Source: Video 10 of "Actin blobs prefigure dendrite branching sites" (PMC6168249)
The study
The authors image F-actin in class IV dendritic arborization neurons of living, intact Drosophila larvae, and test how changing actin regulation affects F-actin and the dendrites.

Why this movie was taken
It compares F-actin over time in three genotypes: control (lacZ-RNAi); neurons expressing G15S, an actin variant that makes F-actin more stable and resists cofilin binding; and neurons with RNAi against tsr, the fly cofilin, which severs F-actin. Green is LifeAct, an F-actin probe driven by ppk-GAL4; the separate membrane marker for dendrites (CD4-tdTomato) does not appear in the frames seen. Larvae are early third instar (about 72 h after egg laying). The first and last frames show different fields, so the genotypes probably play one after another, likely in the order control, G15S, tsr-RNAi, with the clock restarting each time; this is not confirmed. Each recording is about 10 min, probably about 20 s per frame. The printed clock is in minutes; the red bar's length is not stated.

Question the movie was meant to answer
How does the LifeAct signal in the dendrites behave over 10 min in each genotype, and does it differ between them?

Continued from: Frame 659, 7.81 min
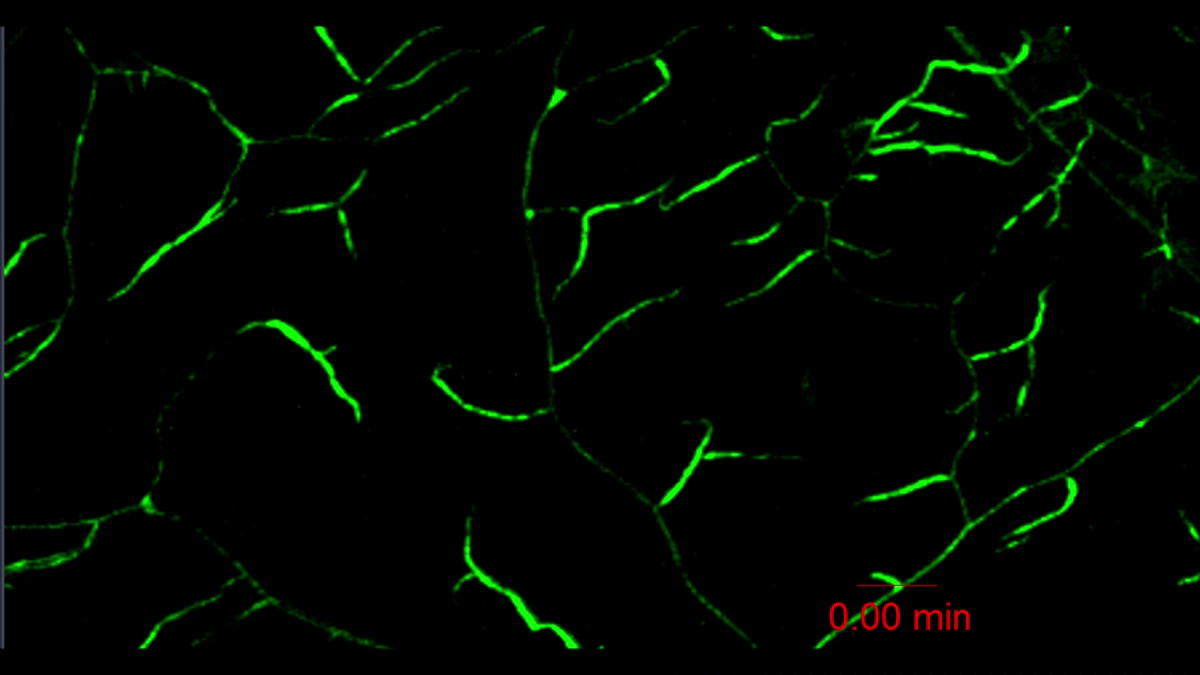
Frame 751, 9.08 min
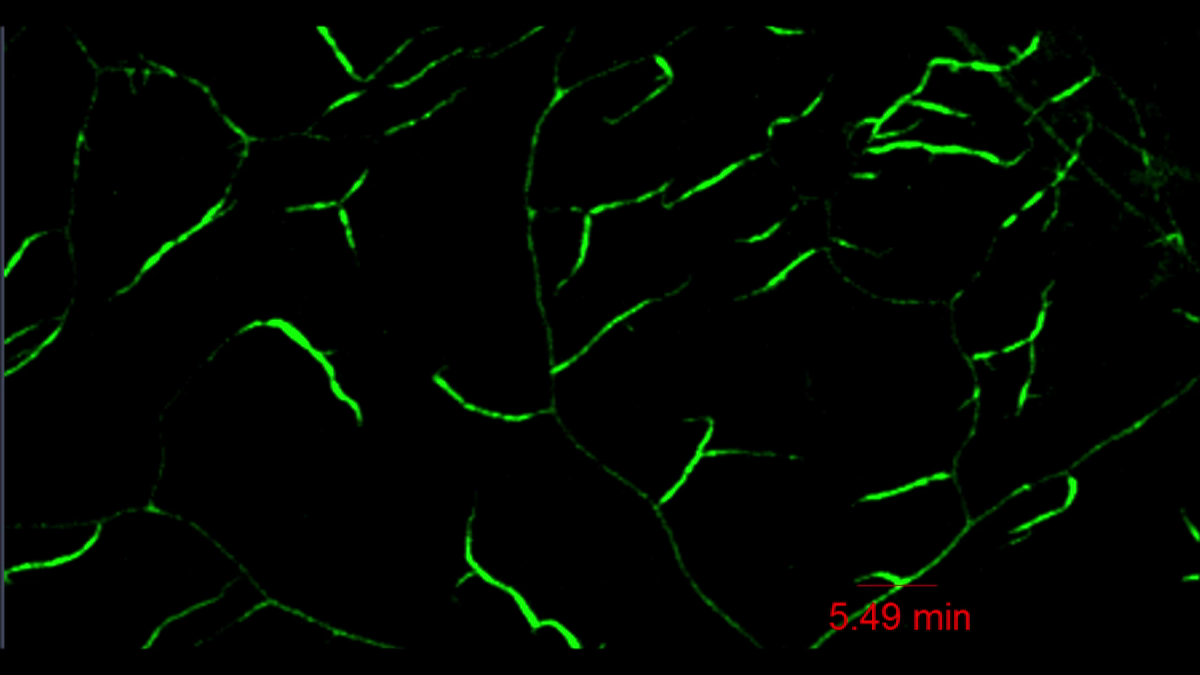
The tsr-RNAi neuron keeps its main F-actin stores in place for 5.49 min, as the reduced-severing explanation predicts. The long rich stretches still begin sharply at their branch points, the three-armed piece stays apart from the arbor, and the rods in the outer arbor keep their order and gaps. About 96% of its initially richest sites still hold at least half of their share of LifeAct at 5 min, close to the G15S neuron and well above the control's 65%. This suggests that losing cofilin is enough to steady these filaments.

The neuron nevertheless still makes fine protrusions, and it does so from the rich stretches. A short spur on a side branch of the central dendrite is faint at the start, clear by about 1 min and still there at 5.49 min. An F-actin-rich twig in the outer arbor shows a nub at about 1 min that is a clear spur by 2.7 min, and another rich stretch nearby puts one out at about 4.6 min. Some polymerisation therefore continues, perhaps because cofilin remains after RNAi or because nucleators need little severing. Two branch-point swellings on the central dendrite lose about half of their LifeAct and a thin connecting dendrite in the upper arbor dims by a similar amount, more than the field as a whole. Other disassembly factors could do this, but a small focus change could also alter such signals.

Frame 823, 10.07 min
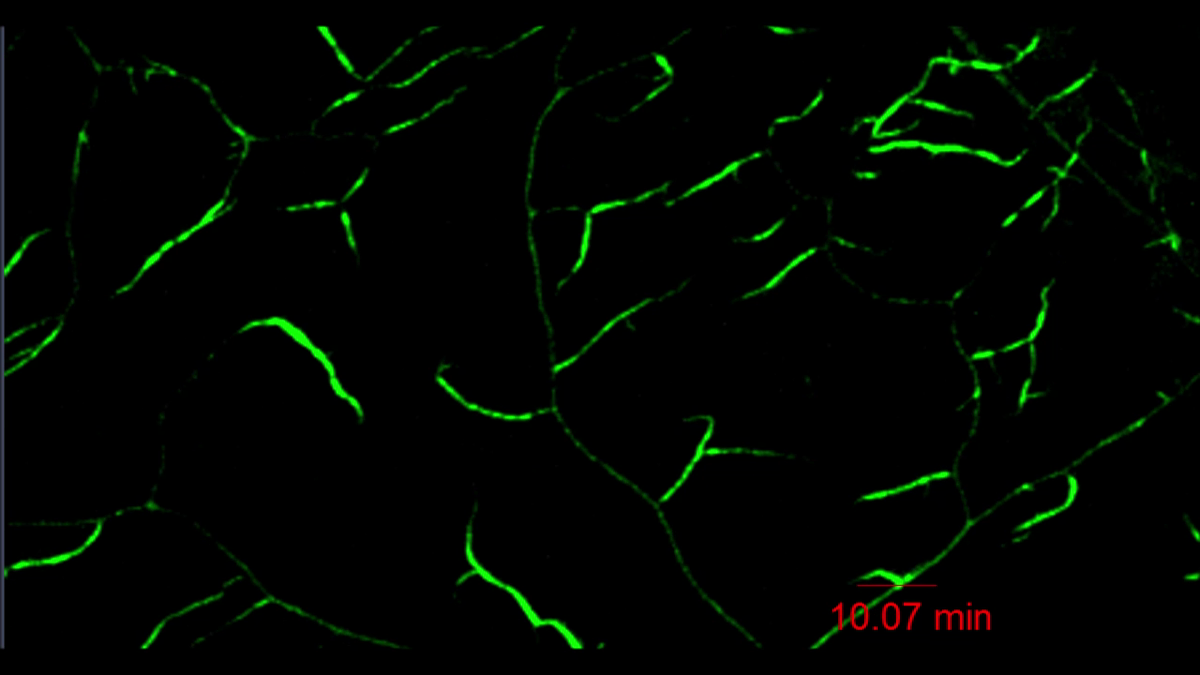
The tsr-RNAi neuron still holds its main F-actin stores at 10.07 min, so they have lasted nearly as long as the control recording. The long stretches keep their sharp starts at branch points, and the outer rods keep their order. About 92% of its initially richest sites still hold at least half of their share of LifeAct, against 60% in the control. With cofilin reduced, filament-rich stretches outlast the changes seen in the control, much as with G15S, which fits both treatments acting through less severing, though each is represented by one neuron.

Fine protrusions keep forming on these stable stretches. A thick side branch in the outer arbor gains a thin spur by about 6.9 min, and the outer dendrite brightens at one spot at 8.7 min and shows a spur there by 9.2 min. The three spurs made in the first half all persist, while one on the curved segment shortens to a nub. Assembly at the edges of a stable store therefore seems to continue when severing is low, and the spurs mostly stay. The weak parts lose F-actin: the link to the curved segment breaks into faint specks at about a third of its starting signal, and two branch-point swellings of the central dendrite fall to under a third. The field as a whole dims by only about 12%, so bleaching alone does not explain these losses, though focus might contribute.

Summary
Class IV neurons hold F-actin unevenly along their dendrites, and local filament content reflects the balance between assembly and loss, including severing by cofilin. The control neuron kept its branch layout for 10.20 min while redistributing F-actin. By about 3 min one connecting branch doubled its LifeAct as a neighbouring twig dimmed, and a gap filled, then partly reopened. F-actin-rich spots came before new protrusions: one stood on the main branch by 0.8 min and had sprouted a spike by 3.0 min, a second spike followed at 4.9 min, and three further sites sprouted between about 7.9 and 9.4 min.

The G15S neuron held its rods, gaps and hooked segment in place for 10.54 min, with changes only in weak, thin processes. The tsr-RNAi neuron kept long F-actin-rich side branches with sharp starts at branch points to 10.07 min. Its faint links and some branch-point swellings dimmed, and several thin spurs grew, mostly from the rich stretches, and stayed. Both treatments fit reduced severing leaving filament stores long-lived, although the movie shows neither severing nor subunit exchange directly.

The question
The movie answers this for one neuron per genotype, introduced by cards reading Control, G15S and tsr-RNAi. The LifeAct pattern changed within minutes in the control and was much steadier in the other two. Of the initially richest sites, 65% in the control, 97% in G15S and 96% in tsr-RNAi kept at least half of their share of the signal at 5 min; at about 10 min the figures were 60%, 90% and 92%. The correlation of the pattern with the opening one fell to about 0.36 in the control, 0.77 in G15S and 0.84 in tsr-RNAi. The two treatments differ in one respect: new spurs were plain in tsr-RNAi, whereas no clear new protrusion was seen in G15S. Whole-field brightness changed by up to about 25% in G15S and 12% in tsr-RNAi, so only changes relative to the rest of the arbor were compared. Focus and altered LifeAct binding could still affect weak signals, and one neuron each cannot show how variable a genotype is.

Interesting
1. In the tsr-RNAi neuron, F-actin-rich side branches start abruptly at branch points on F-actin-poor parents. Branch points may separate actin regulators or microtubule-rich dendrite from terminal branches. The pattern is clear here, but its dependence on cofilin is uncertain. Imaging microtubules, membrane and F-actin together in control and tsr-RNAi neurons would test this.

2. The G15S neuron's rods sit in single file with lasting gaps. Stable filaments may bundle or anneal locally and deplete the gaps. I am confident that they persist, but not about the cause. CD4-tdTomato would show whether dendrite continues through the gaps, and photobleaching tagged actin would show whether rod subunits still exchange.

3. Spurs still form and persist in the tsr-RNAi neuron while the rich stretches hold. Dendrites may contain a stable pool and a separate dynamic one, or some cofilin may remain. I am fairly confident of the spurs, which recur in successive scans, but not of the cause. Measuring Tsr levels, using tsr-null clones and adding Arp2/3 or formin knockdown could separate these.

4. In the control, F-actin-rich spots stood on the main branch before spikes grew there, and one crept a short way before sprouting. Severing may supply short filaments that gather at a future branch site. Other class IV recordings show F-actin puncta forming at or moving to a site, and LifeAct roughly doubling in the minute before outgrowth (PMC12516318). I am confident of the order of events here but not of its cause. Photoactivating tagged actin in a spot would show whether its filaments enter the spike.

